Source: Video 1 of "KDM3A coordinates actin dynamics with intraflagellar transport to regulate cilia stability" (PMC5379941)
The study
The authors use CRISPR/Cas9 to remove the histone demethylase KDM3A from human hTERT-RPE1 retinal epithelial cells, and test what it does in primary cilia, the actin cytoskeleton and intraflagellar transport.

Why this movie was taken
Earlier live imaging had been done with an actin drug, so the authors filmed cells during ciliary growth without serum to look at the cilia themselves. Left panel: parental (wild-type) RPE1. Right panel: KDM3A-null line 2, labelled Kdm3a Cr22.2. One greyscale fluorescence channel is shown. The marker is not named for this movie; it is probably the transfected ciliary membrane marker 5HT6-EGFP, which the paper uses in other live imaging. Brightness differs from cell to cell. The paper describes live imaging on a confocal microscope with a 40x dry lens. The printed clock runs from 0 to 231 min over 22 frames, so about 11 min apart if evenly spaced. Each panel has a green scale bar; its length is not printed.

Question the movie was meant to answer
How do the length, shape and persistence of individual cilia behave over about 4 h in each cell line?

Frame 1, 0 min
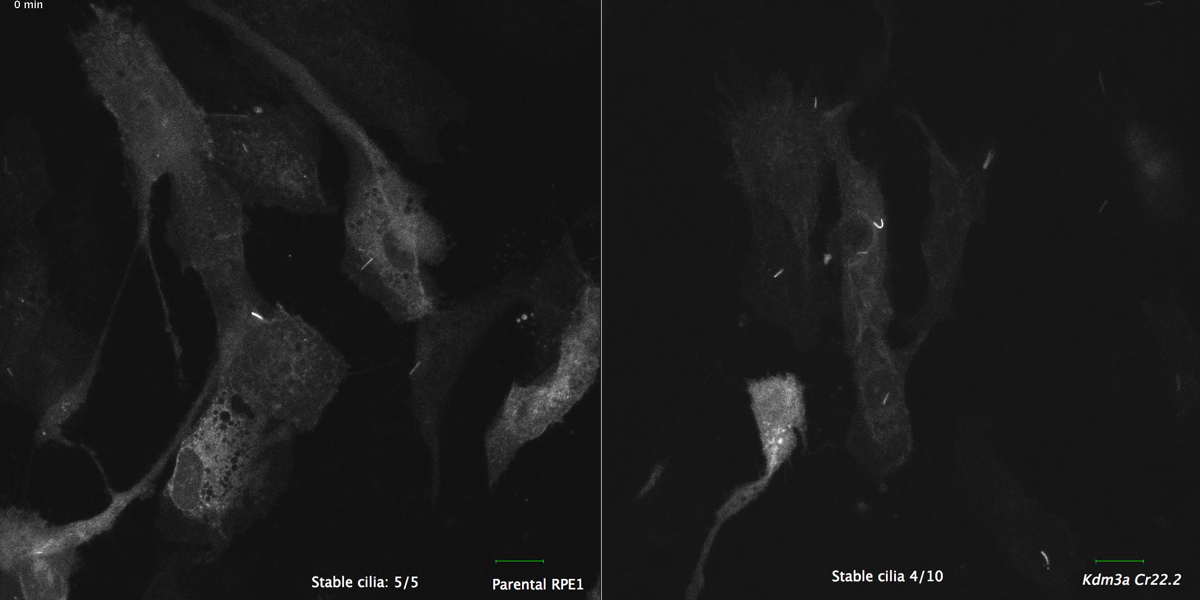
Serum-starved RPE1 cells leave the cell cycle, and the mother centriole docks at the membrane as a basal body and templates a single primary cilium. From other work, kinesin-2 carries IFT trains and tubulin to the axoneme tip and dynein-2 returns them, so length reflects a balance of assembly and disassembly. Cortical actin generally restrains ciliation, partly by affecting vesicle supply and the release of ciliary tips. KDM3A removes H3K9 methylation, so its loss could alter actin or IFT genes; the movie asks whether cilia built without it hold their length and shape.

Both lines are already ciliated at the start, so this movie tests maintenance and further growth more than initiation. The marker, probably 5HT6-EGFP, is concentrated in thin rods that stand out against weaker plasma membrane and internal signal, as expected for a receptor retained in the cilium. The clear parental cilia are short and fairly straight. KDM3A-null cilia are more varied: several are straight, but one beside a nucleus is hooked and another is curved. Tilt in a thin optical section could also alter apparent length. Some parental cells contain marker-free vacuoles, perhaps from transfection or starvation stress. The printed stability scores, 5/5 and 4/10, are the authors' verdict; one frame cannot show stability.

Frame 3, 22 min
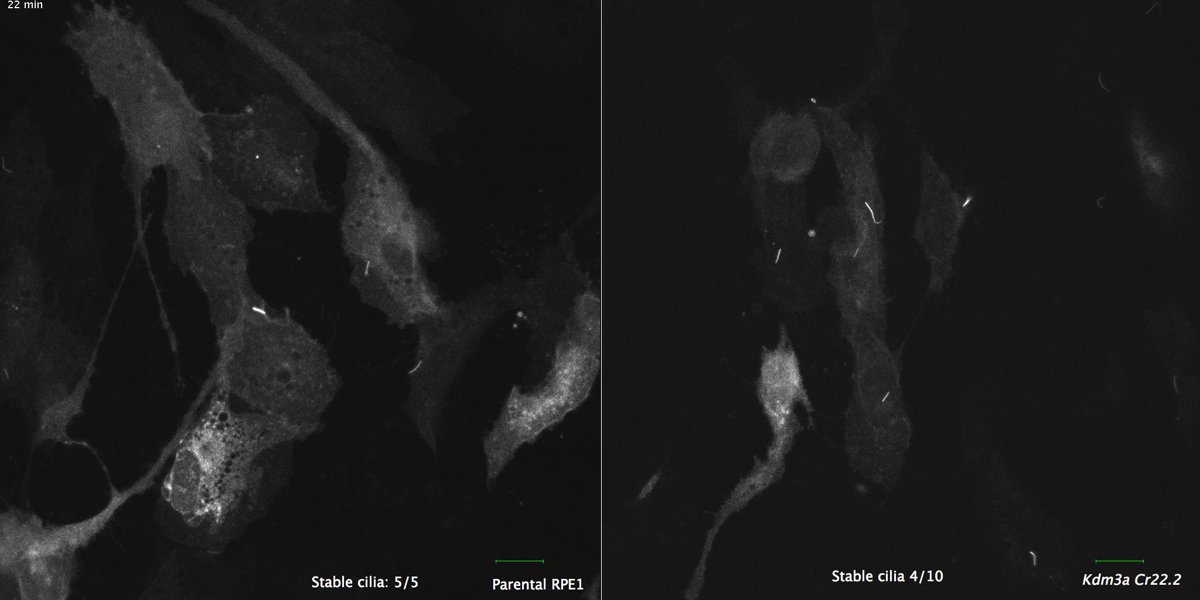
Cilia in both lines mostly persist over these 22 min but swing and bend on their basal bodies, so changes in projected length cannot yet be read as assembly or loss. In parental cells, the cilium beside the nucleus of one ciliated, vacuole-bearing cell pivots without obvious shortening. Another, on the edge of a dim triangular cell, hooks sharply at 11 min and relaxes to a gentle curve by 22. A third shrinks to a bright dot, probably turning end-on.

In the KDM3A-null cells, the hooked cilium opens into a longer-looking rod with a short bent foot. The hook was therefore not a fixed deformity; the length traced along the shaft changes little, so unfolding explains most of the apparent gain. The cilium near the top of the same cell group becomes a dot, through tilt or shortening. The curved cilium near the lower edge has small marker spots just beyond its free end at 0 min and farther away by 11-22 min, as if fragments are leaving the tip, though their source is not seen.

The null cell bodies also remodel: one spread cell contracts into a disc, another retracts with its cilium following the cell edge, and the bright cell's broad front narrows. This probably reflects actomyosin contraction and adhesion release, but does not show that KDM3A loss caused it.

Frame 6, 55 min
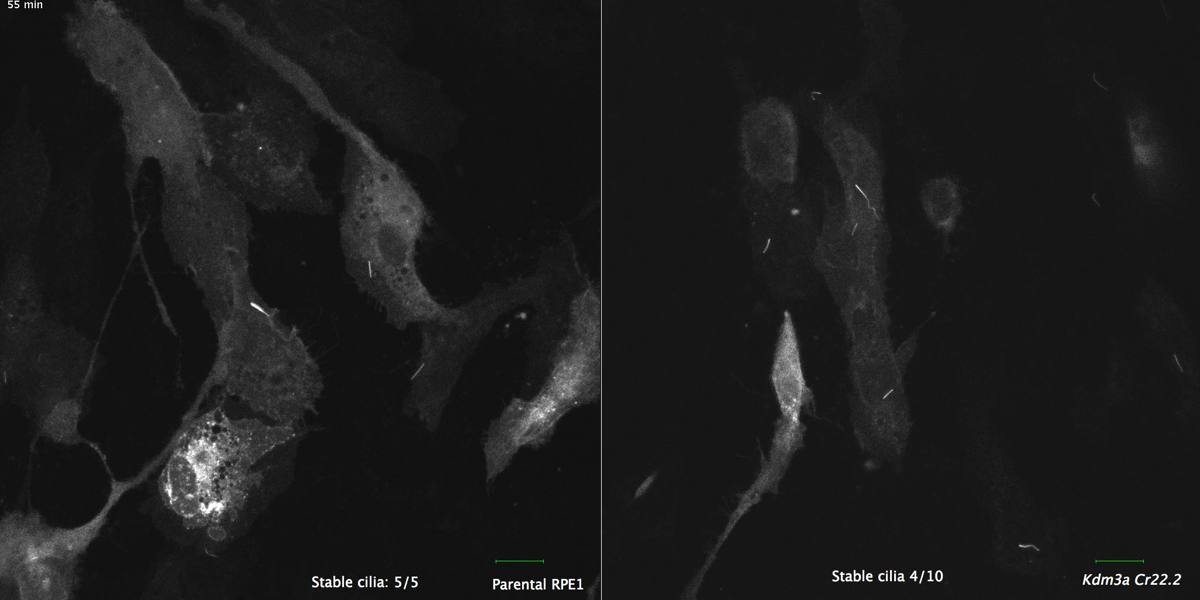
Parental cilia mostly stay rod-shaped while their cells move, whereas KDM3A-null cilia keep changing shape. The parental cilium at the margin between two cells gains visible length gradually, ending with a thinner extension; this may be tip growth, or a tilted end coming into focus. The curved cilium of the dim triangular cell straightens, and the one beside the nucleus persists. A different, heavily vacuolated parental cell with no clear cilium pulls away from its neighbour, widening the gap between them. Its internal marker brightens strongly into clusters near the nucleus, probably in secretory or endosomal membranes.

In the null line, the dot at the top of the cell group reopens into a small hook, so its earlier shortening was at least partly tilt. The formerly hooked long cilium now has a fine, wavy end, and the one near the lower edge extends from a hook into a wavy rod. The null cell to the right of the group contracts into a small rounded body as its cilium shrinks to a dot, then is no longer resolved. Resorption, shedding or carriage out of focus could each explain this. Irregular axoneme support is a possible cause of the waviness, but is not shown here.

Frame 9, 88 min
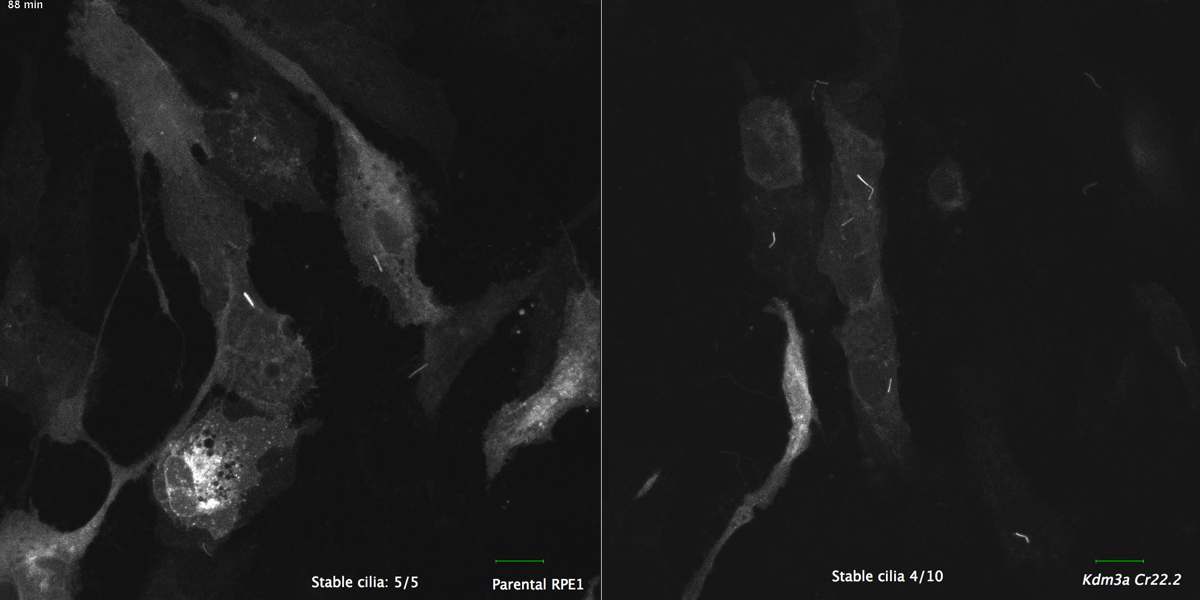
KDM3A-null cilia persist but keep refolding, mostly along their outer parts. The long cilium's wavy end curls into a J by 66 min, then remains as a sharp kink with a shorter visible outer segment. A distal axoneme that bends easily could explain this; loss of tip membrane or an end leaving focus could explain the shortening. The cilium at the top of the group opens from a small hook into a near right angle, and by 88 min one of its arms is long, thin and beaded, as membrane looks when little axoneme supports it, though the axoneme is not labelled. The cilium of the dim cell to the left goes from nearly straight to curved, then kinked, while the one in the lower spread cell mainly pivots, becoming faint and then clear again.

Bending is not unique to the null line: the cilium of the dim triangular parental cell hooks again at 66-77 min and is straight by 88. The thin extension on the marginal parental cilium is no longer visible, weakening the case for sustained tip growth.

The bright null cell extends and fans out its formerly pointed end, probably by renewed actin-driven protrusion, so its earlier narrowing was not a lasting collapse.

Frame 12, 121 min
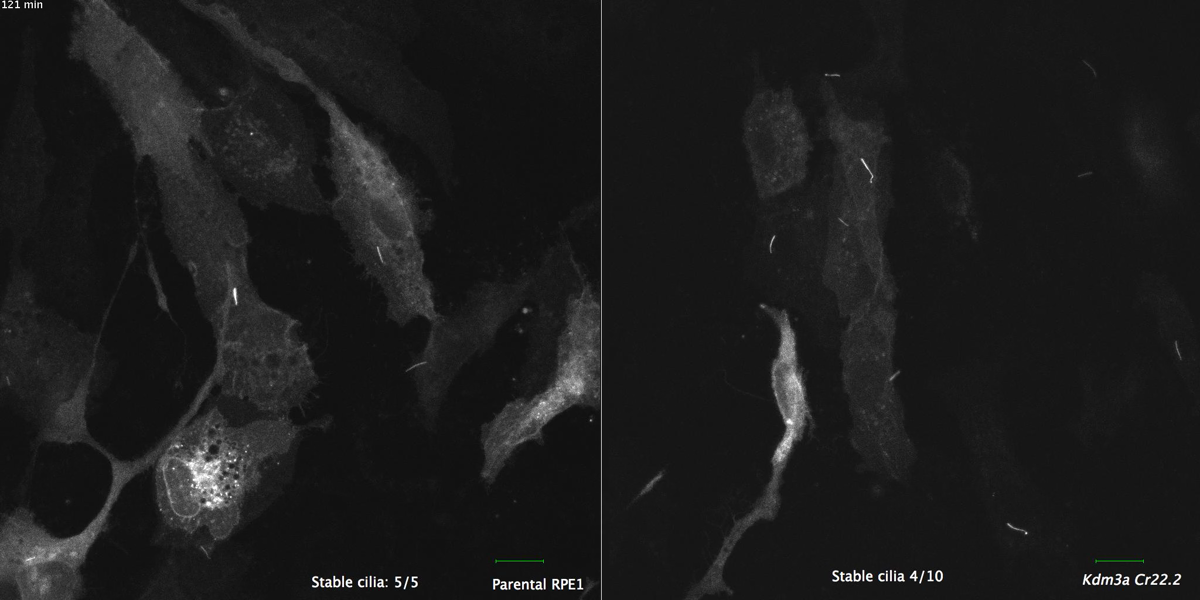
KDM3A-null cilia keep changing shape without a general loss, and much of the bending reverses within one or two time points. The dim cell's cilium relaxes to a gentle curve, curls into a J by 110 min, then reopens by 121. A faint cilium in the space to the right of the group straightens from a hook by 110 min. Such reversals suggest flexible shafts pushed by cell movement or fluid, not permanently misbuilt axonemes.

The cilium at the top of the group changes differently. At 99 min it has two arms at a right angle; by 110 its beaded arm is gone, leaving a rod about as long as the other arm, with a bright spot at the former corner. The rod brightens and total marker does not fall, so the arm may have folded back or been drawn in; shedding with better focus on the rest is also possible. The long cilium's kink persists, and its outer segment is now short and irregular. The cilium near the lower edge flattens and ends in a bright spot, perhaps a tip swelling; no release is visible.

Parental cilia pivot and bend mildly without shortening. The small rounded null cell elongates and dims, still without a resolvable cilium. In the bright null cell, marker concentrates beside the nucleus, possibly in a membrane compartment or an end-on cilium.

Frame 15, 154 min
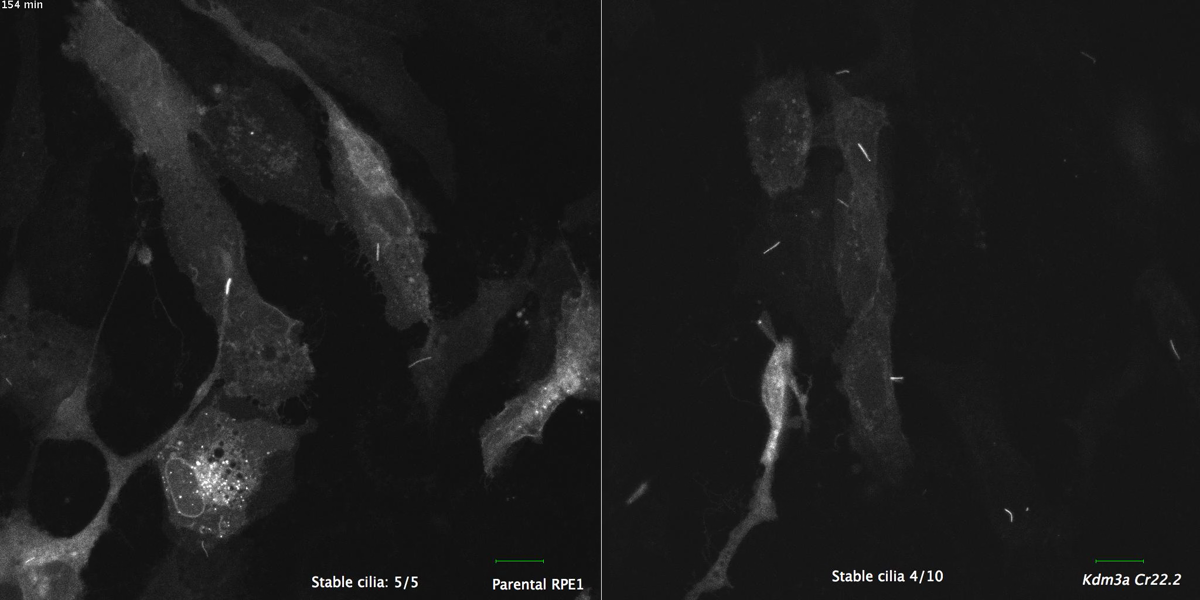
One KDM3A-null cilium is now lost outright and two others appear to lose distal material, the strongest sign so far of instability beyond bending. The faint cilium to the right of the group is an intact rod at 132 min; at 143 it is replaced by two spots and a faint short thread, and by 154 only spots remain. Breakage, membrane vesiculation or whole-cilium shedding fits this one-step change better than slow resorption.

The long cilium's kinked outer segment curls back at 132 min, then is no longer seen, leaving a shorter straight rod through 154 min. Resorption or shedding fits, though the segment could have tilted out of focus. In the cilium near the lower edge, the bright end spot separates from the shaft by 143 min, leaving a rod about a third shorter that is hooked by 154. This resembles the swelling and tip fission, dependent on actin, seen in mouse fibroblast cilia carrying a 5HT6 marker [PMC8789910], but an unseen out-of-focus connection remains possible.

Other null cilia do not share this: the dim cell's cilium straightens and pivots, and that of the lower spread cell swings outward. Parental cilia pivot with little change in visible length.

The bright null cell retracts its front, leaving a thin stalk, and extends a side process. Its juxtanuclear spot disperses into an elongated cluster, making a membrane compartment likelier than an end-on cilium.

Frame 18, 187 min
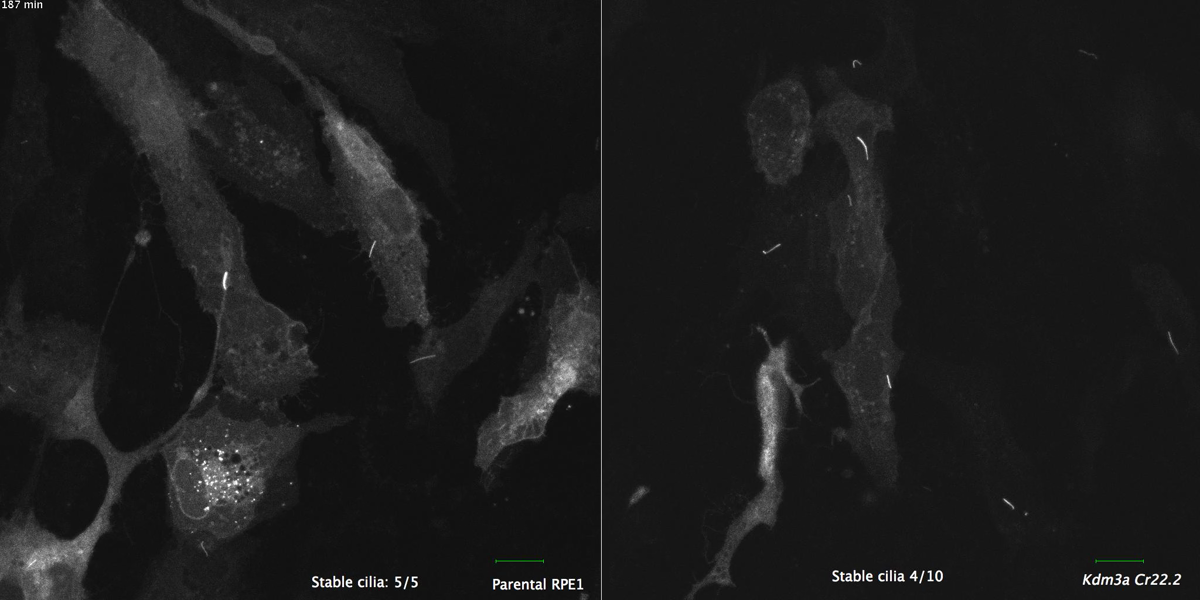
KDM3A-null cilia are still bending, and the long cilium now weakens my reading that it had lost its distal segment. It stays straight to 165 min, then curves at one end by 176 and shows a longer curved shaft at 187. The outer part had probably tilted out of focus, although some regrowth is possible.

By contrast, the cilium near the lower edge stays bent to 176 min and straightens by 187 while the spot remains separate nearby. About 44 min of separation strengthens the case for a released tip, though a thin or out-of-plane link cannot be excluded. The cilium lost to the right of the group does not return; its spots drift and one fades.

The null cilium at the top of the group curls tightly by 187 min, and the dim cell's cilium folds sharply at one end. Bending confined to one end suggests a locally compliant shaft, perhaps loaded by cell movement. The lower spread cell's cilium instead swings along the cell edge as a rod.

Parental cilia tilt slightly and keep their shape, even as the bright cell at the margin spreads a ruffled edge. The cilium of the dim triangular cell has lengthened steadily and is now about half as long again as at the start, the best evidence here of continued growth, although gradual flattening into the focal plane could contribute.

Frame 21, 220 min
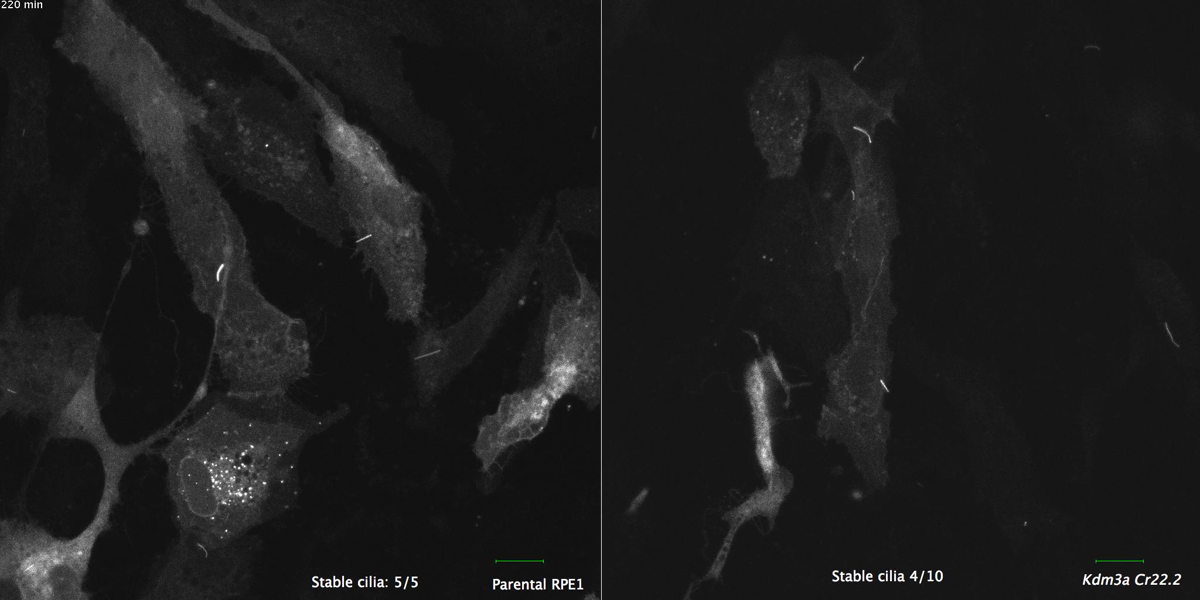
Two more KDM3A-null cilia now disappear abruptly, both brighter and better resolved than the faint one lost earlier. Between 187 and 198 min, the dim cell's cilium gives way to a bright spot and a faint curved thread nearby, while the lower-edge cilium is replaced by a few spots. Neither rod returns by 220 min, when only small spots remain. Loss within one time point, leaving puncta, suggests breakage, membrane vesiculation or whole-cilium shedding more than slow tip-first resorption, although rapid resorption is possible. In serum-stimulated mouse kidney cells, whole cilia are often shed in under two minutes, while serum-starved controls keep theirs [PMC6699714]. Other null cilia stay sharp, arguing against a general focus shift, but local tilt or lifting cannot be fully excluded. The dim cell's earlier folding may have marked a weak shaft, though the lower cilium was straight before loss.

Bending alone does not predict loss: the long null cilium refolds and persists, and the tightly curled upper one reopens. Parental cilia remain; one swings widely at little cost to its length, so they withstand similar movement.

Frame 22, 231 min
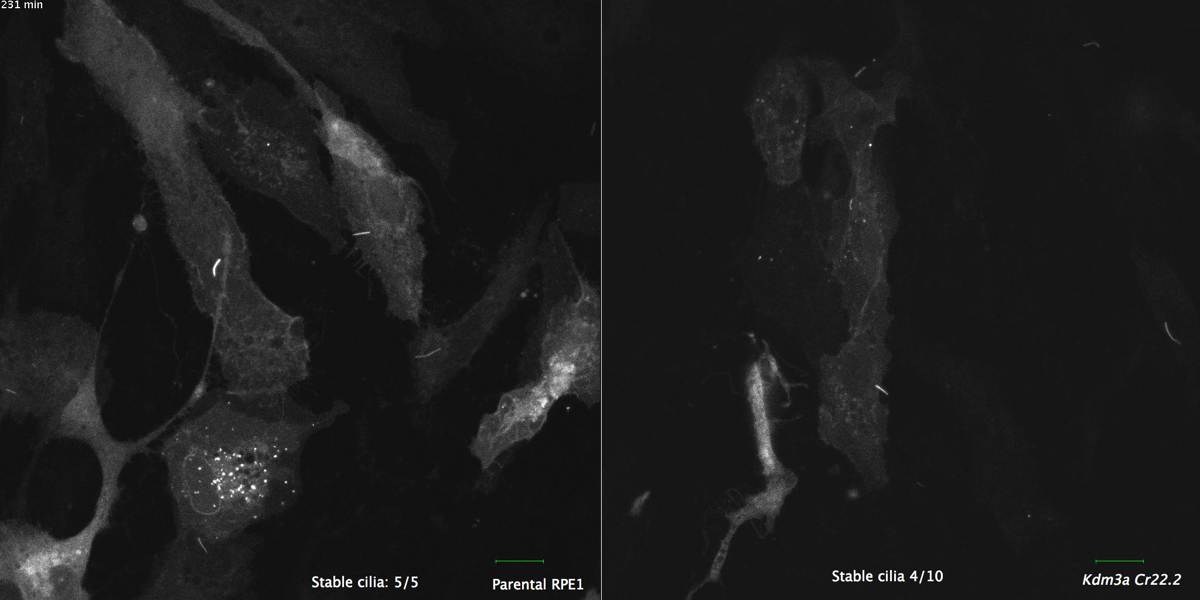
The long KDM3A-null cilium now collapses from a curved rod to two dots, a faint one where its straight end lay and a brighter one where its bent outer end lay. An end-on turn should leave one dot, so loss of the shaft, by breakage, vesiculation or shedding with remnants, fits better. The clock ends here, so whether a rod would return is unknown. The dots make it resemble the cilia lost earlier, and it no longer shows bending without loss.

The null cilium at the top of the group becomes shorter and dimmer while a bright spot appears beyond its free end, in line with the shaft. At 220 min the shaft reached toward that place, so it has probably released its tip, although a faint link could remain unseen. The cilia lost earlier do not return as rods.

Four null cilia survive as unbroken rods, pivoting or curving, so instability is uneven; the one at the far side of the field is now clearly longer than at the start. The parental rods all remain, with only slight pivoting and bending, and the parental cilium that became a dot early on is still a dot. Overall, the null line combines repeated deformation with several apparent losses, consistent with the authors' scores. Weaker axoneme support, altered IFT or actin-driven membrane release could underlie this; the ciliary marker alone cannot separate them.

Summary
In serum-starved RPE1 cells, a basal body anchors one axoneme wrapped in membrane, probably marked here by 5HT6-EGFP. From other work, IFT balances assembly and disassembly at the tip, while actin influences membrane supply and tip release. Both lines were already ciliated at 0 min. Parental cilia then pivoted, and some bent briefly (one hooked at 11 and 66-77 min and was straight by 88). The clear parental rods all persisted to 231 min, but another parental cilium shrank to a dot by 22 min and stayed one. KDM3A-null cilia folded and reopened repeatedly: the hooked cilium at 0 min was a long, wavy-ended rod at 55, kinked at 121 and curved at 187. The cilium near the lower edge apparently released a tip spot by 143 min. A faint cilium to the right of the group broke into spots between 132 and 143 min, and the lower-edge and dim cells' cilia did so between 187 and 198; none returned. By 231 min the long cilium was only two dots, one at each end of its former shaft, and the upper cilium had a detached spot beyond its shortened shaft. The null cells also contracted, retracted and re-extended, so some cilia were being moved by their cells.

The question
Partly answered. Persistence and shape differ clearly within these fields: parental rods remain at 0, 55, 121, 187 and 231 min, whereas null cilia change shape in most intervals and several disappear (compare 132 with 143, 187 with 198, and 220 with 231 min). Of ten null cilia I can follow, four remain unbroken rods, which agrees with the authors' 4/10, although I cannot know that they counted the same ones. Visible length is not constant even in stable cilia: the parental cilium of the dim triangular cell rises from about 0.4 to 0.6 of the scale bar, and the null cilium at the far side from about 0.35 to 0.6. The dim null cell's cilium also lengthened before it was lost, so growth and instability can coexist. Tilt alters projected length and the scale is unprinted. One small field per line, without rescue, cannot establish that KDM3A loss is the cause.

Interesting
1. Four null cilia end as puncta rather than shrinking steadily: one at 132-143 min, two in well-separated cells at 187-198, and the long one at 220-231. A shared disturbance, such as fluid movement, could explain the pair but not the spread of times, so individually fragile shafts or membranes seem likelier. Fairly sure of the timing, unsure of the cause. Faster z-stacks with axoneme, membrane and basal-body markers would separate shedding from resorption, and controlled flow would test fragility.

2. Null cilia often fold at one end while the rest stays straight (121 and 187 min), and one had a thin, beaded arm at 88-99 min. The shaft may be locally compliant, perhaps where axonemal microtubules end early. Fairly sure of the folding, unsure of the structure. Correlative electron tomography and tubulin-modification staining would test this.

3. In the heavily vacuolated parental cell without a clear cilium, internal marker changes from diffuse signal around vacuoles (0 min) to bright clusters (55-88 min), then discrete puncta (187-231 min). This could be endolysosomal sorting of excess receptor, or stress. Sure of the redistribution, speculative on identity. LAMP1 or Rab labelling and lower marker expression would test it.

